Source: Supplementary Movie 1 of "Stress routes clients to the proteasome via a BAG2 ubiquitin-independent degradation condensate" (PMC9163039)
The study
The authors express fluorescently tagged BAG2, a protein that binds Hsp70-family chaperones, in cultured human neuroblastoma cells (SH-SY5Y). They image where BAG2 is in the cell, with and without various stresses, and ask what kind of structures it forms and what these do.

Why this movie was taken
It is part of the basic description of BAG2 granules. The cells stably express BAG2 tagged with the green fluorescent protein Clover; no stress treatment is mentioned for this movie. Green is Clover-BAG2, and the on-screen label calls the green bodies granules. It is a single-panel, close-up confocal view, deconvolved and rendered in Imaris blend mode, which gives a shaded 3D impression, so shading and dark rims may come from the rendering. The printed clock runs from 0:00:00 to about 0:50:15 (h:min:s); the frame interval is not stated. Scale bar 1 µm.

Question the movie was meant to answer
How do individual BAG2 granules behave over time, in position, shape, size and number?

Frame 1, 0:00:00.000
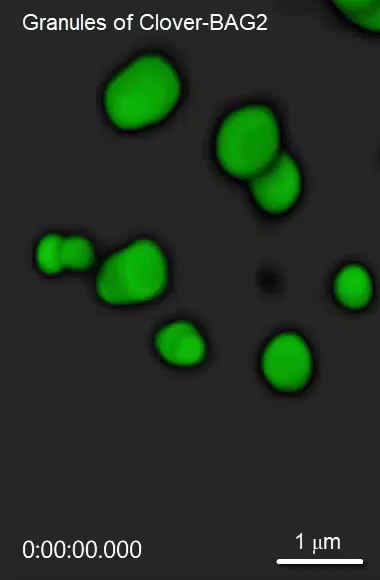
BAG2 is a co-chaperone. From other work, it binds Hsp70-family chaperones, promotes the nucleotide exchange that releases their client proteins, and restrains the ubiquitin ligase CHIP, so it helps decide whether a client is refolded or degraded, and by which route. In these neuroblastoma cells, Clover reports where BAG2 accumulates; Hsp70, clients and any membranes are unlabelled.

Without a stated stress, BAG2 is already concentrated into discrete bodies about 0.4 to 0.9 µm across, far larger than a single chaperone complex. Diffuse BAG2 probably exists between them but is not visible in this rendering. Several bodies are smooth and rounded, as surface tension would make a liquid-like condensate, although a compact aggregate or a membrane-bound compartment could look similar at this resolution. Others are paired: two small lobes share a narrow waist, a larger body touches a smaller neighbour, and a few have a second lobe overlapping the first. Such pairs could be fusing, splitting, stably docked, or simply lying at different depths, which one time point cannot decide.

The next 50 minutes test these possibilities. Liquid bodies that truly touch should merge and round up, solid ones should keep their contours, and tethered ones should move together. Changes in size and number will show whether BAG2 is gathering or dispersing.

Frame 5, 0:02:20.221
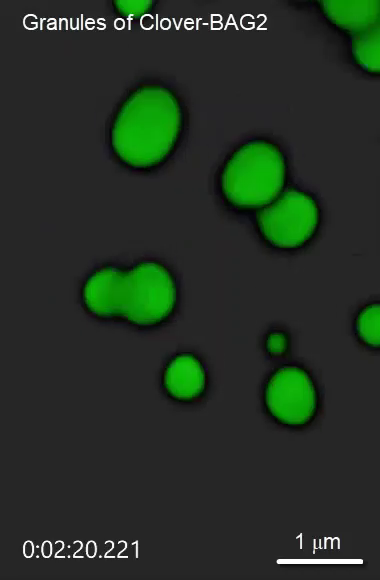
The BAG2 granules have moved and changed how they contact one another. Most shift together by about 0.4 µm, so that part is cell or stage drift rather than transport of individual granules. They look identical through 1:10, and everything changes at once by 2:20, so the order of events within the step is lost.

Beside this drift, the small two-lobed granule and its larger neighbour have given way to one broad-necked dumbbell. The two small lobes probably coalesced and then joined the neighbour, as liquid-like bodies can, though the small pair may instead have left the imaged depth. The double-contoured granule below is now a single smooth one, which fits rounding up or simple reorientation. In contrast, the large pair stays together with its boundary intact, so contact alone does not ensure quick fusion; docking or tethering is possible. A granule about 0.25 µm across has appeared close to where a dim spot lay at the start, once drift is allowed for. The spot is probably its weak signal, so the granule more likely came into the imaged depth than assembled anew.

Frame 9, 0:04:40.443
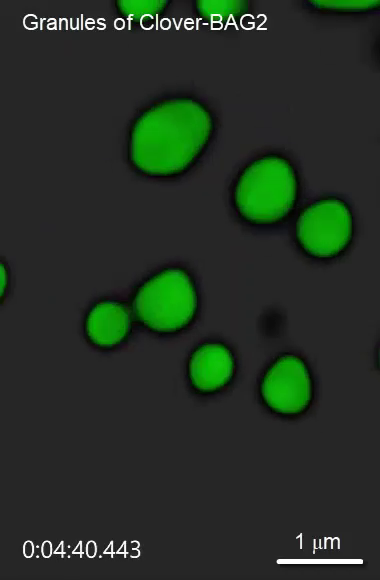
The BAG2 granules are parting rather than merging, and now move individually. The broad-necked dumbbell has become two bodies, about 0.55 and 0.75 µm across, and a gap has opened between the large pair. My earlier reading that the dumbbell was a completed fusion now looks doubtful: surface tension opposes splitting a merged droplet, so its lobes were more likely docked or overlapping in depth, although active pulling could divide one. The first half of that reading survives. The smaller body is a single round granule with about 20% less projected area than the original two-lobed one, as expected when two equal droplets merge without losing material. The larger body tapers toward its former partner with only faint signal between them, perhaps a residual attachment or blur.

Neighbours shift by different amounts and directions, so drift alone no longer explains the motion; diffusion, cytoplasmic flow or motor-driven pulling could. The largest granule has a new long axis, and another is now pear-shaped, which fits deformability or simple rotation. The tiny granule is no longer bright, but a dim spot remains at its place, so it probably slipped out of the imaged depth rather than dissolved. The view again changed in one step, apparently about 2 min 20 s apart, so the route between states is unseen.

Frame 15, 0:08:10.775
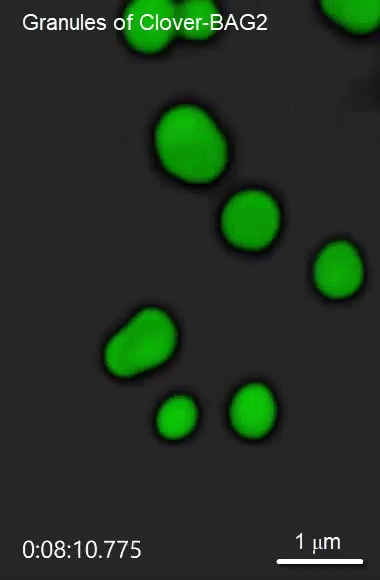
One pair of BAG2 granules that had parted is back in contact and may now be fusing. The two bodies form a broad-necked dumbbell at 7:00, and by 8:10 the neck has largely filled, leaving a capsule about 1 µm long. Surface tension would drive this in a liquid-like body, and relaxation over minutes would suggest a viscous one. A faint internal contour persists, so overlap in depth or rotation remains possible. Rejoining after separation favours the residual attachment I suggested, or at least reversible contact.

Contact has other outcomes. The former large pair has moved farther apart, to about 1.2 µm between centres. Its outer member carries a small lobe at 7:00 but is a smooth oval by 8:10. It shows no obvious net growth over the interval, so the lobe could have detached or left the imaged depth as easily as been absorbed.

The lowest granule sharpens to a point, then becomes oval, and the largest shifts its long axis, again consistent with deformation or rotation.

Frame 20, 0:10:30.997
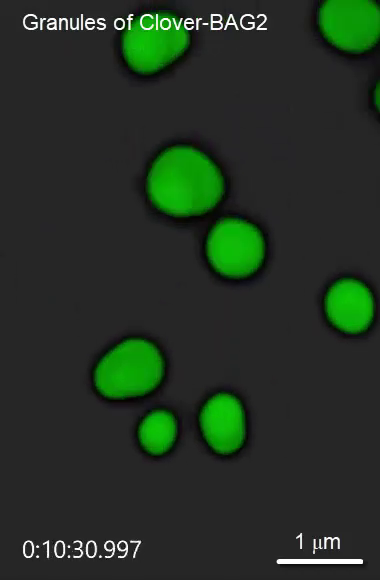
Two BAG2 pairs now look more like completed or nearly completed fusions. The capsule formed by the rejoined pair has shortened from about 0.95 to 0.85 µm and broadened slightly into an egg shape, while its projected area falls by less than a tenth. This is what a viscous liquid body does as surface tension shrinks its surface without losing material, and it strengthens the fusion reading, though rotation in depth remains possible. Near the title, a doublet with a clear waist has become one tapered body. Its projected area is about a fifth smaller, close to what two merging droplets would lose, so it is probably an earlier stage of the same relaxation, although part of it was previously out of view.

The other granules do not simply coalesce. The largest rounds up and approaches its round neighbour, but they stay distinct, while that neighbour and the outer oval one move apart to about 1.5 µm. A shared displacement dominates, probably cell drift, with independent motion added. A granule entering at the edge need not be newly assembled. The picture is unchanged through 9:55 and then jumps, so fusion speed is unresolved.

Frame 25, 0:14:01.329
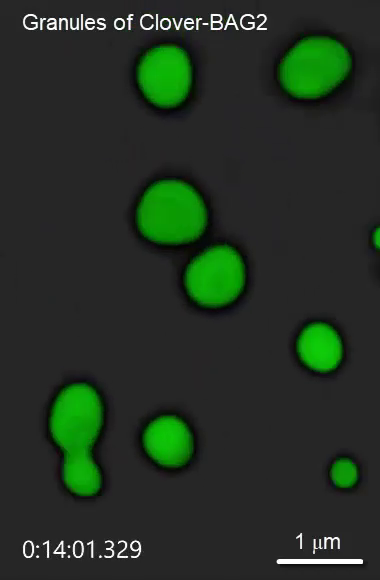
The rounded product of the earlier pair has now joined its smaller neighbour, probably beginning another fusion. It first relaxed from an egg to a slightly rounder body, about 0.8 by 0.7 µm, as expected of a viscous droplet. A gap still separated it from the neighbour at 12:51. By 14:01 one continuous neck, about 0.3 µm wide, bridges the two, the larger lobe stretches along their shared axis, and their combined projected area is roughly conserved. Surface tension should next widen the neck. Because a similar dumbbell separated earlier, docking, overlap in depth or a tether pulling the lobes remains possible.

The top granule also rounds up. Beside the dumbbell, another granule carried a dimmer shoulder at 12:16 but is now round without obvious growth, so the shoulder may have been absorbed or shifted in depth. The tiny granule came in from the edge, so it is not evidence of assembly. The largest granule and its round neighbour move slightly closer yet stay distinct, so proximity alone is not enough for fusion.

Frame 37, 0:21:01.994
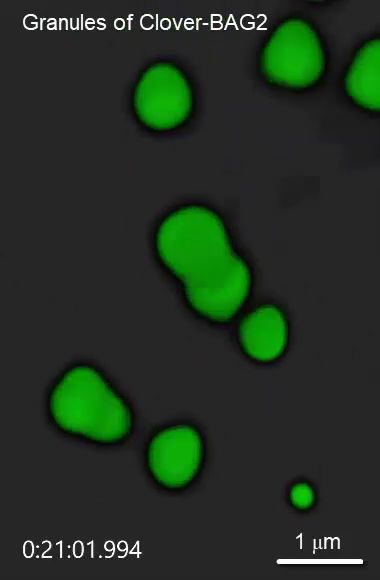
Two BAG2 contacts tighten, but neither is yet a proven fusion. The largest granule and its round neighbour, which had long stayed distinct, nearly touch at 16:21 and by 18:41 share a broad waist. Their centres close from about 0.9 to 0.6 µm, less than their combined radii, so they are coalescing or stacked in depth. A curved boundary between them persists at 21:01, so either mixing is slow or they overlap.

In the older dumbbell, the small lobe first swings around the larger one without separating, as a real attachment would allow. The neck then fills to give a smooth egg at 18:41, but a second lobe is discernible again at 21:01. This weakens my expectation of simple neck widening: rotation or overlap probably contributes.

The bright outer granule reverses its earlier separation, approaching the large pair steadily until only a thin gap remains. Flow, tethering or motor pulling could do this. The tiny granule looks slightly smaller, perhaps from BAG2 loss or a depth shift.

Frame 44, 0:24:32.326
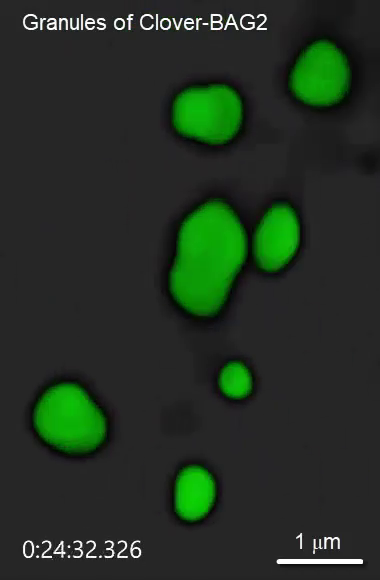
Fusion of the two composite BAG2 bodies now looks more likely. The older dumbbell has shortened from about 1.05 to 0.9 µm and its second lobe is no longer distinct, consistent with slow rounding by surface tension. In the large pair, the curved internal boundary has also disappeared, leaving one bean-shaped body, as expected if the contents have joined. That body shortened by 22:12 but is longer again at 24:32, so rotation, or stretching by flow or a tether, must add to simple relaxation.

Other contacts are less settled. The outer granule draws away, appears two-lobed, and by 24:32 is probably the oval beside the pair's upper lobe; near-contact did not commit it to merging. The top granule stays round through 23:57, then shows a second lobe, perhaps a partner arriving from another depth.

The tiny granule, if tracked correctly, moves over 1 µm and widens from about 0.27 to 0.4 µm while the lowest granule narrows. BAG2 exchange could do this, but so could depth shifts.

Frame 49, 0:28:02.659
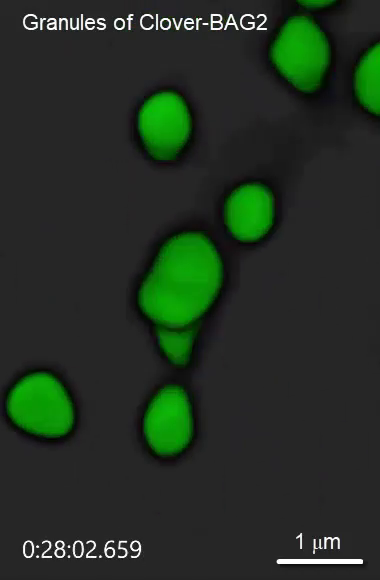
The largest BAG2 body first rounds further, then shows that its fusion may not be complete. By 26:17 it has lost its waist, shortening from about 1.4 to 1.25 µm and broadening slightly, as surface tension would make a merged liquid-like body do. By 28:02, however, a notch and a curved internal boundary are back, so the boundary's earlier loss did not prove that the contents had joined; two lobes rotating or overlapping in depth also fit.

A tapered lobe now emerges beneath this body, pointing toward the granule below. The tiny granule is no longer separate, so it may be this lobe, stretched, or partly hidden behind the body. A tether or flow could draw out the tip, but no link to the granule below is visible. A faint strand now runs from the outer granule toward the topmost one. It is probably weak Clover signal, if not rendering shadow, so these granules may share a thin strip of cytoplasm or a track.

Contact is again reversible: the topmost granule meets a neighbour through a faint bridge at 26:17, and they are about 0.35 µm apart by 28:02. The lowest granule cannot be tracked securely, because another may have replaced it at 26:17.

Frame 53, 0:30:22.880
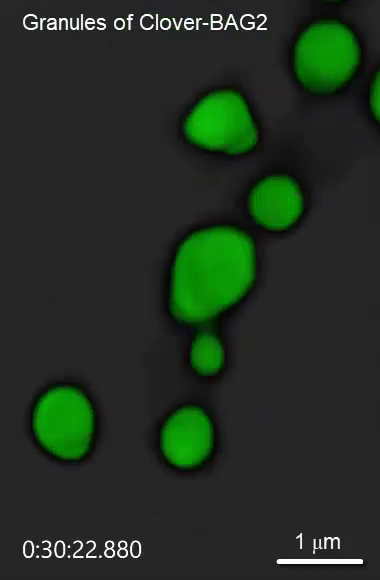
The small BAG2 lobe beneath the largest granule has become a distinct bead, about 0.4 by 0.5 µm, with only a faint neck still joining them. Its size matches the tiny granule seen before, which favours that granule having been partly hidden behind the large body. Budding off is still possible, but surface tension alone would not pinch a bead from a compact droplet, so it would need a pull. The lobe's former point now looks less like a tether to the granule below, because the gap to that granule has widened.

The largest body loses its notch and boundary again without becoming round. Since this contour has come and gone before, it does not prove mixing. The upper outer granule and the topmost one become rounder, as liquid bodies or rotating ones would. The upper left granule moves about 0.65 µm, against roughly 0.3 µm for most others, and shows a dimmer second lobe, which could be a partner, docked or at another depth.

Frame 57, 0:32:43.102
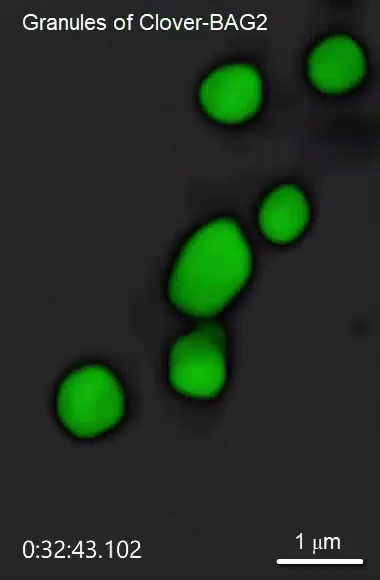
One more BAG2 contact is forming as the granule that had stayed apart below the bead closes in on the large body. It travels about 0.85 µm while the large body barely moves, narrowing their centre-to-centre distance from roughly 1.95 to 1.2 µm. A dimmer lobe now caps it on the side facing that body, most simply the bead, docked with it, starting to fuse, or overlapping at another depth. The neck from the large body is no longer clear, so the bead may have changed partners. Flow or motor pulling could drive this approach; I dismissed a tether too readily on the basis of a widening gap, although none is resolved.

The lowest granule is the older dumbbell, followed from its joining at 14:01 in steps of no more than about 0.4 µm. It has lost its dim rim and is almost round, about 0.85 by 0.8 µm. Its volume, about 0.27 µm³ if axially symmetric, matches the roughly 0.26 µm³ of the two bodies that joined, and they have not come apart since. This makes it the best-supported fusion so far, taking many minutes, although rotation still blurs the exact course. Another granule also loses its dimmer lobe without obvious growth. The large body becomes a smooth, narrower oval but remains elongated, so relaxation is incomplete or something still stretches it. The picture holds through 31:33, hiding the path between states.

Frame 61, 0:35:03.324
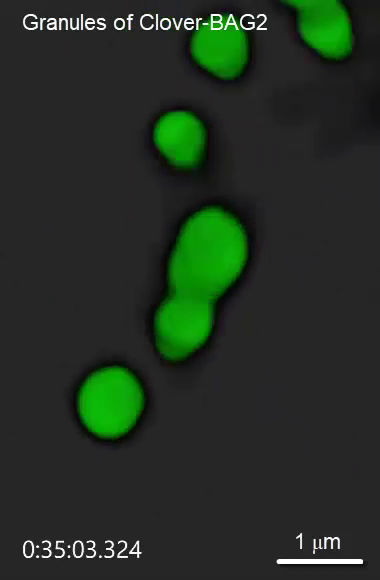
The large BAG2 body and the granule that approached it now form a broad-necked dumbbell, as expected early in the fusion of viscous, liquid-like bodies. Their centres close from about 1.15 to 0.9 µm and a continuous neck roughly 0.55 µm wide bridges them, although earlier dumbbells came apart, so docking or overlap in depth remains possible. The dim lobe that faced the large body is now on the granule's far side: the granule and its partner may have rotated, or the bead may have joined the neck while another lobe came into view.

The outer granule leaves its place beside the large body and probably crosses past its upper end, about 1.5 µm, while the large body barely moves. Its matching size, and the preserved spacing of the upper two granules, support this tracking. Such independent movement fits flow, motor pulling or diffusion, and again shows proximity without commitment to fusion. The upper right granule now narrows toward a partner at the edge. Everything changes after 33:53, so the neck's formation is unseen.

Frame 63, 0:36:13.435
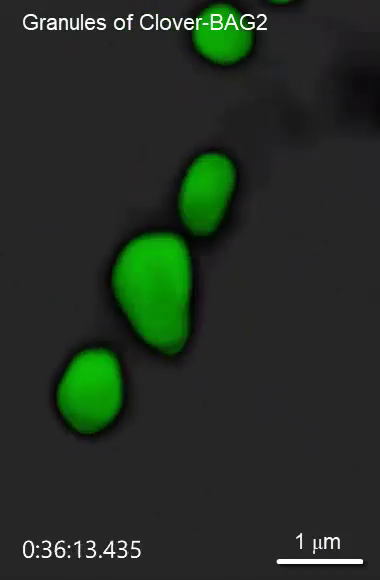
The large BAG2 dumbbell has probably gone further toward fusion. Its waist is gone, and it has shortened from about 1.9 to 1.45 µm into a tapered body about 0.9 µm wide, with projected area down by about a sixth, as expected when surface tension pulls two viscous lobes into one. Its volume, about 0.6 µm³ if axially symmetric, is close to the summed volumes of the large body, the granule and the bead, so nothing obvious was lost. A dimmer tip with a faint crease shows that relaxation is incomplete. The narrow end has also swung to the opposite side of the long axis, so rotation in depth could hide a waist, as it may have done before.

The outer granule reverses again, moving about 0.7 µm back to within roughly 0.15 µm of the large body. It lengthens to about 0.95 µm, but its long axis lies some 40° off its path, so simple stretching along the direction of travel is not the obvious cause; an overlapped partner, rotation or a pull from elsewhere could explain it. The lowest granule also becomes oval without touching anything, so contact is not required for shape change. The picture holds through 35:38, hiding the course of the merger.

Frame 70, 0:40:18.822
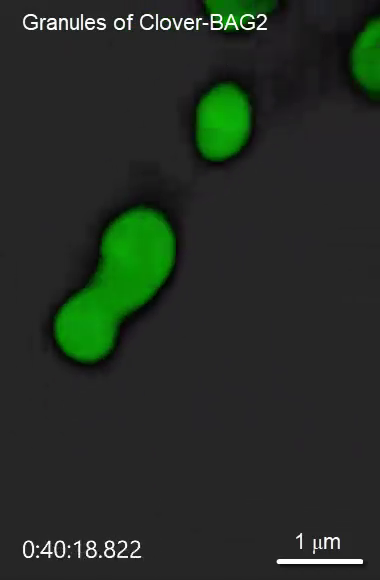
The large BAG2 body has taken on another partner: the lowest granule, itself the rounded product of the dumbbell that formed at 14:01, stays separate until 37:58 and is joined to it from 38:33 by one continuous neck. Already-merged bodies are thus still able to join. The granule covers most of the closing distance, and centre-to-centre spacing falls from about 1.45 to 1.05 µm. By 40:18 the lobe surfaces have smoothed: the large body's point is rounded, the lower lobe is nearly spherical, and the curved boundary and dim shoulder seen at 38:33 are gone. This fits local relaxation of soft, liquid-like material.

The neck itself does not widen; it narrows, from about 0.75 to 0.6 µm, and the dumbbell stays about 2 µm long. Surface tension alone should fill the neck, so mixing may be slow, something may be pulling the lobes, or rotation in depth is changing the view. Fusion remains unproven.

The outer granule becomes rounder, then oval again, as its gap from the large body opens from about 0.15 to 0.85 µm, so near-contact again did not commit it to merging. The granule entering at the edge is not evidence of assembly.

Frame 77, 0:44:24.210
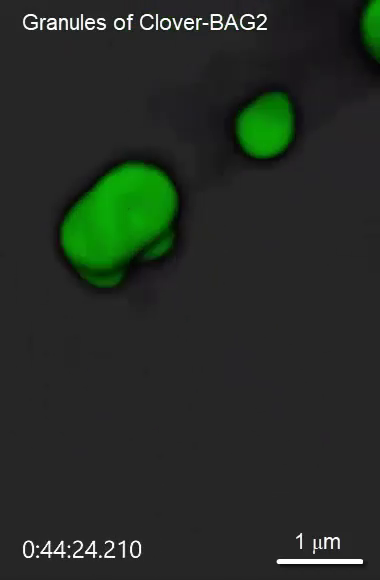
The large BAG2 dumbbell now looks more like a fusion that is completing. Its neck, which had stopped widening, fills from about 0.6 to 0.75 µm by 42:03, and by 44:24 the waist is nearly gone. The body shortens from about 2.0 to 1.8 and then 1.55 µm while projected area falls by only about a tenth, as expected when surface tension rounds up two viscous lobes without losing material. The earlier stall therefore probably reflected slow relaxation, opposing tension or the viewing angle, rather than a permanent barrier to mixing.

Two dimmer lobes emerge beneath the capsule by 44:24, each set off by a dark boundary. They are probably granules docked or overlapping at another depth; buds cannot be excluded. Their appearance means rotation may account for some of the shortening.

The outer granule rounds up while moving away, then returns toward the large body, tapering instead toward the neighbour at the edge. A faint strand, probably weak Clover signal, runs past it toward that edge, so a pull along it is possible, as is rotation. The granule at the top edge leaves view, so its loss is not dissolution.

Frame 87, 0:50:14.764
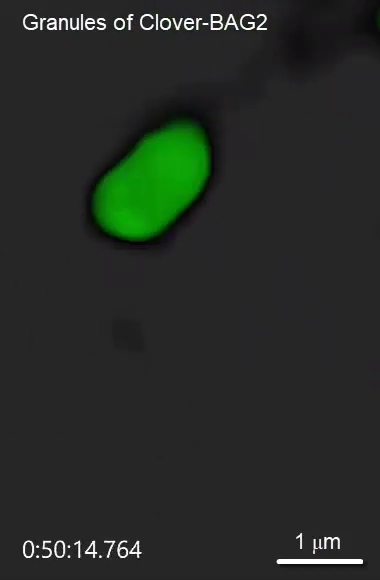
The large BAG2 body stays joined but does not relax steadily to a sphere. By 46:44 an upper notch and a lower step reveal two lobes again, so my reading of a completing fusion was premature. These marks largely smooth away by 49:04, leaving an oval about 1.5 by 1.0 µm, as rounding by surface tension would. By 50:14 the body has swung round and lengthened to about 1.65 µm at nearly unchanged width, with about a tenth more projected area. Stretching a droplet of fixed volume should narrow it, so a body tilting back into the plane of view explains this better, although flow or a pull may add to it. The two dim lobes beneath it are gone, absorbed or hidden.

The outer granule moves away, shows a dimmer lobe at 49:04, then disappears, most likely past the edge or in depth; dissolution is not shown.

Overall, BAG2 granules are mobile and probably soft, with reversible contacts and some likely slow fusions. Because granules leave the field, the falling count does not measure merging or disassembly.

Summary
BAG2, an Hsp70 co-chaperone, concentrates in these neuroblastoma cells into discrete bodies up to about 0.9 µm across at the start, without a stated stress. Surface tension probably rounds them, as in viscous condensates, although Clover shows neither their composition nor any membrane.

The granules share a drift but also move independently, and contact leads to different outcomes. A small doublet becomes one round body by 4:40. This body and its neighbour part by 4:40, rejoin by 7:00 and become rounder by 12:51, a probable fusion. The product joins a small granule at 14:01 and is almost round by 32:43 with volume conserved, the best-supported fusion. The largest granule and its round neighbour share a waist by 18:41 and lose their boundary by 24:32, but a boundary is back at 28:02. This composite joins a third granule by 35:03 and, at 38:33, the rounded product of the 14:01 joining. It shortens by 44:24, looks two-lobed at 46:44, and at 50:14 is one elongated body about 1.65 µm long. Other granules approach closely and withdraw. The picture jumps about every 2 minutes on average, which hides most intermediate steps.

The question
The movie answers this partly. Position is clearest: granules move independently, approach and separate (2:20 to 8:10, and the outer granule from 33:53 to 36:13). Shape changes between round, oval, tapered and two-lobed, so the bodies are probably soft, but rotation can mimic this. Individual size is fairly stable, with larger bodies appearing when granules join. The best fusion evidence is 7:00 to 12:51 and 14:01 to 32:43, then 35:03 to 36:13 and 38:33 to 44:24; lobes returning at 28:02 and 46:44 keep the large body's mixing unproven. Number is not measured: several bodies become essentially one by 50:14, but some left the field or imaged depth. No assembly or dissolution is secure; the tiny granule at 2:20 lies near a dim spot present before and after.

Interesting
Joining seems slow and uneven. The neck present from 38:33 narrows, then fills by 44:24, and lobes reappear at 46:44. Viscous contents, a surface barrier or docking could explain this, as could rotation. In another cell line, interferon-induced BAG2 condensates undergo both fusion and fission (PMC13142436), so real separation is possible too. Confidence is moderate for the stall, low for its cause. Tests: faster volumetric imaging, photoconverting one partner to watch mixing, and half-granule FRAP.

The outer granule moves about 1.5 µm by 35:03, then reverses, while the large body barely moves. From 28:02 a faint strand, probably weak Clover signal, runs past it. In another movie of the study (Supplementary Movie 4), BAG2 bodies sit beside Tau-marked microtubules, so a track is plausible. Independent movement is fairly sure; active transport is a guess. Tests: denser tracking with labelled microtubules and actin, with nocodazole or latrunculin.

The final body's volume, roughly 0.8 µm³ if axially symmetric, is near the rough 0.9 µm³ total of its four presumed contributors, and earlier joinings at 14:01 and 35:03 also conserve volume. This could mean growth by coalescence with little BAG2 loss. Confidence is low to moderate, because rendering and hidden depth affect all values. Test: integrated Clover intensity in raw stacks, before and after joining.

